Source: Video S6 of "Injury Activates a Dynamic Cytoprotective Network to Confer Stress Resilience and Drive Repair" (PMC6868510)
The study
The authors use a laser to wound the epithelium of living Drosophila embryos, film the tissue afterwards, and use genetics to test how genes linked to stress protection act in the wounded epithelium. Nrf2 (dNrf2 in the fly) is a regulator of the cellular antioxidant response; Gadd45 has been implicated in DNA damage repair.

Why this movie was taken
It compares wounds in three embryos, side by side: control (left), dNrf2-RNAi (centre) and Gadd45-RNAi (right, labelled dGadd45-RNAi). RNAi lowers expression of the named gene. The epithelium is labelled with Moesin-mCherry (magenta) in all three panels; there is no separate marker for reactive oxygen species, DNA damage or immune cells. Frames are 15 min apart; the printed clock, taken to be time after wounding, reads 50 min in the first usable frame and 110 min in the last. Scale bar 20 µm. The text supplied does not state the exact embryo stage or the Gal4 driver for this movie.

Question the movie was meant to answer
How do the wound and the surrounding epithelium change over time in each of the three genotypes, and do they differ?

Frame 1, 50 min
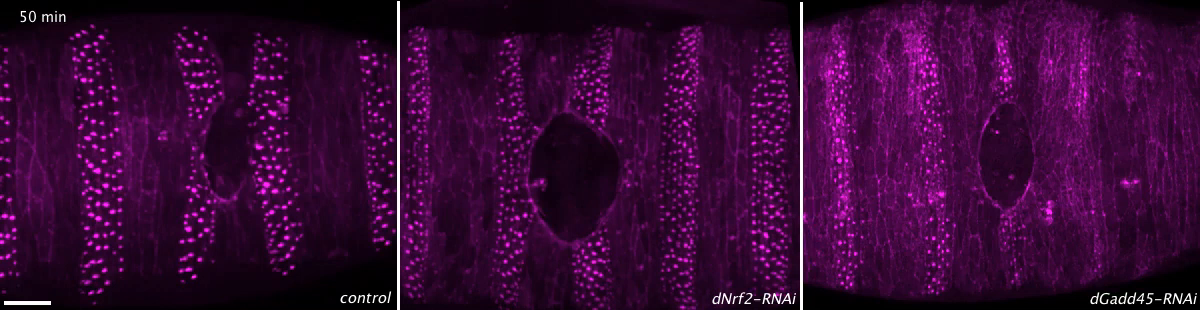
The tissue is the embryo's ventral epidermis, a single-layered sheet whose cells cannot rely on division to fill a gap at this stage. Moesin-mCherry probably reports F-actin through Moesin's actin-binding region. It marks cell cortices and, in segmental belts, the dense actin bundles that prefigure denticles. In other work these appear at about stage 14 and shrink by stage 16 [PMC4890672], so these embryos are probably near stage 15.

In such wounds, front-row cells typically assemble a contractile actomyosin cable that works as a purse-string, while their protrusions finally knit opposing edges together [PMC3994776]. Wounding also generates reactive oxygen species, which help recruit immune cells [PMC3629559] but can damage the epithelium. The knockdowns ask whether repair depends on antioxidant defence (dNrf2) or DNA repair (Gadd45).

At 50 min all three wounds are open, and their edge cells have concentrated actin along much of the margin, consistent with a cable; in the control it is clearest at one pole of the wound. The control gap is about 20 by 40 µm. The Gadd45-RNAi gap is about 23 by 44 µm, roughly a quarter larger in area, and the dNrf2-RNAi gap, about 39 by 55 µm, has about 2.5 times the control's area. Without earlier frames, larger initial wounds or slower closure could explain this. The finer denticles in the Gadd45-RNAi embryo may also mean a slightly different age, so each wound's change over time matters most.

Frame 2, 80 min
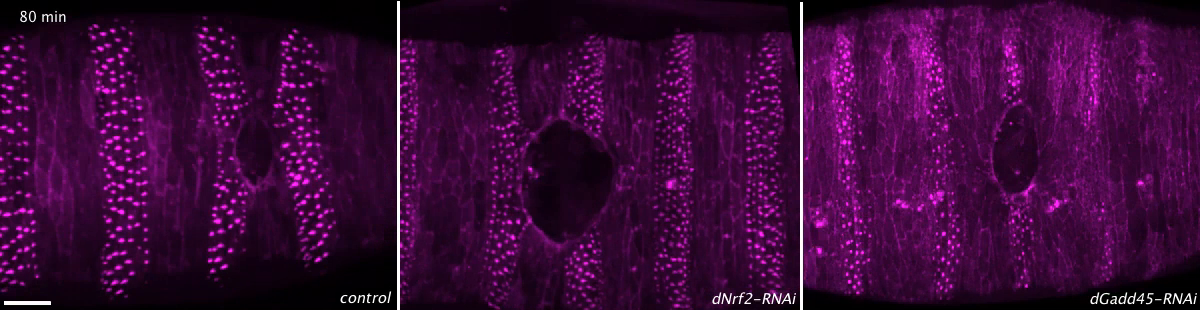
The control epidermis is closing its wound by drawing in the margin, mainly along the wound's long axis. Over these 30 min the gap falls from about 20 by 41 to 15 by 28 µm, losing nearly half its area. At the pole where actin was densest, edge cells now converge on a tapered tip rich in Moesin-mCherry, consistent with cable contraction and perhaps the start of zippering, although individual protrusions are not resolved. Not all the shortening is made at the edge: flanking denticles converge too, giving about 5 of the 13 µm, and belts away from the wound shorten by a similar 10%. The whole sheet is therefore compacting along the belts, possibly as the embryo changes shape.

The Gadd45-RNAi epidermis also closes, to about 19 by 38 µm, losing close to 30%; most of its shortening carries the denticles beyond the two poles inward with the margin. The dNrf2-RNAi gap loses only about 3% and does not narrow. Its 2–3 µm shortening is no more than the 4–5% compaction of its unwounded belts, so the edge makes no measurable advance of its own, although it keeps an actin-rich rim. Oxidative damage may limit how well these cells contract or crawl, but nothing here reports it.

Wound size alone does not easily explain the lag, because the dNrf2-RNAi edge also advances less in absolute distance. Still, this is one embryo per genotype.

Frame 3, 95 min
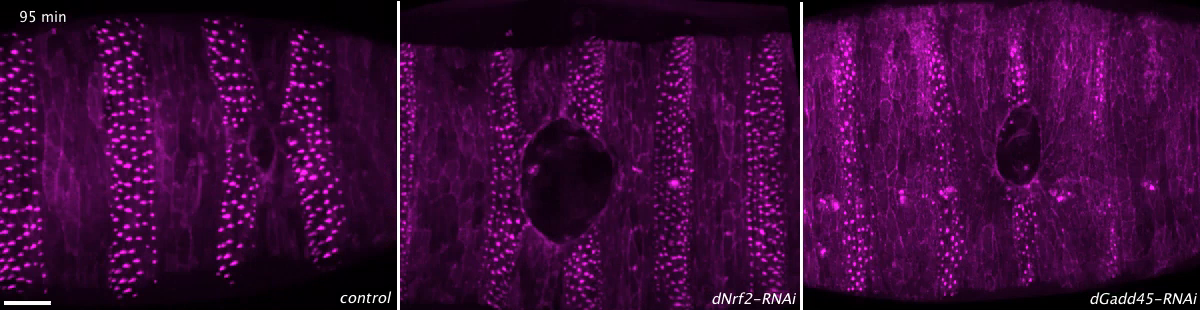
The control epidermis keeps closing quickly: its gap shrinks from about 15 by 28 to 10 by 19 µm, losing more than half its area in 15 min. The two sides advance about 2.5 µm each, while both poles move in, each roughly 3–4 µm past the denticles beside it. The Moesin-rich pole leaves a dense, tapering patch of cortex behind it. Opposing edge cells are probably being brought together and knitted there, though individual contacts are not resolved. The facing denticle belts keep their spacing and whole-sheet compaction has slowed to a few percent, so the gap now closes mainly through movement and reshaping of cells near the margin.

The Gadd45-RNAi epidermis falls further behind: its gap shortens to about 34 µm but barely narrows, losing only some 11%. The denticles beyond its poles converge by about 3 µm, nearly as much as the gap shortens, so the wound edge hardly advances past its neighbours. The dNrf2-RNAi gap is essentially unchanged at about 39 by 52 µm, although a Moesin-rich rim persists around much of its margin, weaker along one side. Its edge cells may generate too little tension or crawling force, or the surrounding sheet may resist; actin labelling alone cannot separate these.

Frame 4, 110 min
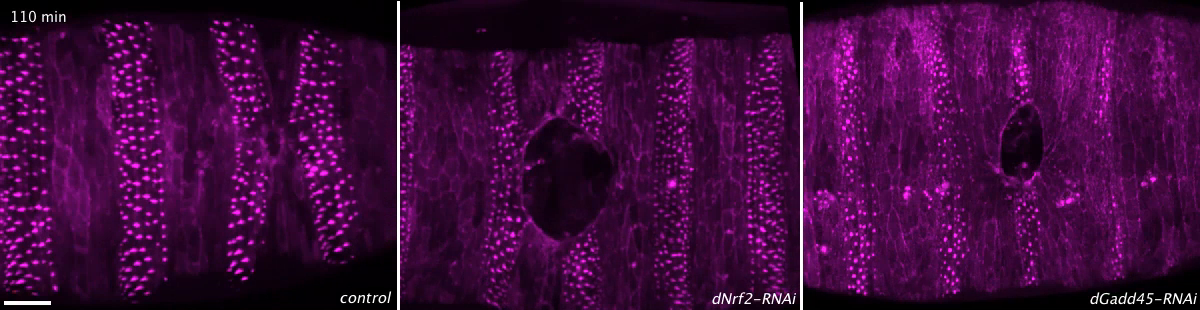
The control epidermis has almost sealed its wound. Its gap shrinks from about 10 by 19 to 6 by 11 µm, losing roughly 60% of its area in 15 min. The actin rim thickens around the remnant and merges with a diffuse, Moesin-rich patch at the pole that has already drawn together, as expected when opposing edge cells meet and knit, though protrusions are not resolved. The innermost denticle columns facing each other across the wound stay about 26 µm apart, while denticles between one column and the gap have fanned out toward it. Front-row cells of that belt therefore probably spread into the gap without pulling the belts together.

The Gadd45-RNAi gap shortens to about 18 by 32 µm, again losing about 11%, so it is still closing but at the same slow pace as in the previous interval. The dNrf2-RNAi gap hardly changes, although its edge cells still hold a Moesin-rich rim. Since 50 min, the control has lost about 90% of its area, Gadd45-RNAi about 45% and dNrf2-RNAi about 4%.

This fits both genes supporting timely repair, perhaps by limiting oxidative and DNA damage in the epithelium. Damage is not measured, and one embryo each cannot exclude differences in initial wound or age.

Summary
The late-embryonic ventral epidermis closes a laser wound by moving and reshaping existing cells. In such wounds, front-row cells typically combine an actomyosin purse-string with protrusions that knit opposing edges together, while rows behind them stretch and intercalate [PMC3994776]. Moesin-mCherry, which probably reports F-actin, enriches along much of the margin of all three wounds at 50 min, so every genotype can mobilise actin there.

By 80 min the control epidermis has lost nearly half its gap, with edge cells converging on an actin-rich pole. The gap more than halves again by 95 min. By 110 min it is about 6 by 11 µm, and its thickened rim merges with diffuse Moesin-rich cortex, consistent with edges meeting; individual protrusions are not resolved.

The Gadd45-RNAi epidermis closes moderately until 80 min, then at about half that rate, leaving about 18 by 32 µm at 110 min. The dNrf2-RNAi epidermis keeps an actin-rich rim but barely changes its gap, from roughly 39 by 55 to 38 by 52 µm. The sheet also compacts along the denticle belts, by about 15% in the control, 5–8% in dNrf2-RNAi and 2–9% in Gadd45-RNAi, so part of each wound's shortening is not made at its edge. Away from the wounds, no new gaps open in either knockdown sheet.

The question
The three wounds do differ. Between 50 and 110 min the control epidermis loses about 90% of its gap and nearly seals, Gadd45-RNAi loses about 45%, and dNrf2-RNAi about 4%, no more than its sheet's own compaction. The 50 and 110 min frames show this best; the 80 and 95 min frames show the control still progressing while Gadd45-RNAi slows.

The movie answers the descriptive question clearly for these embryos, but the genetic question only partly. There is one embryo per genotype, the dNrf2-RNAi wound is already about 2.5 times the control's area at 50 min, and the first 50 min are missing. Size alone is an unlikely explanation: in another movie of the same study, an embryo with no labelled knockdown has a wound spanning nearly as much of its segment at 50 min, yet its gap is no longer visible by 99 min. Slow closure fits roles for antioxidant defence and DNA repair, but neither type of damage is measured.

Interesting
1. The dNrf2-RNAi edge cells keep an actin-rich rim of steady strength for an hour, with no advance beyond the compaction of the whole sheet (clear observation). Actin assembly may be uncoupled from force, through weak myosin activity, poor crawling or a resistant sheet. Imaging myosin and protrusions, plus laser cuts of the rim to measure recoil, would separate these.

2. The Gadd45-RNAi gap shortens by about 12 µm, mostly from one pole, but the denticles beyond its two poles converge by about 10 µm over the same hour (moderately sure). The margin seems to travel with its neighbours rather than past them, whereas in the control denticles flanking the wound supply only about 8–9 of the 30 µm. The rim may still pull on the sheet while front-row cells fail to stretch or intercalate, or the sheet may simply be compacting. Tracking cell outlines in several embryos, with myosin and DNA-damage markers around the margin, would test this.

3. Beside the control wound, one denticle belt is squeezed to little more than a single column at 50 and 80 min; by 95 and 110 min its denticles fan out toward the shrinking gap, while the facing columns stay about 26 µm apart (moderately sure; focus or newly formed denticles could contribute). Belt cells probably stretch into the gap while the belts hold their places. Tracking individual denticles and cell outlines in three dimensions would test it.

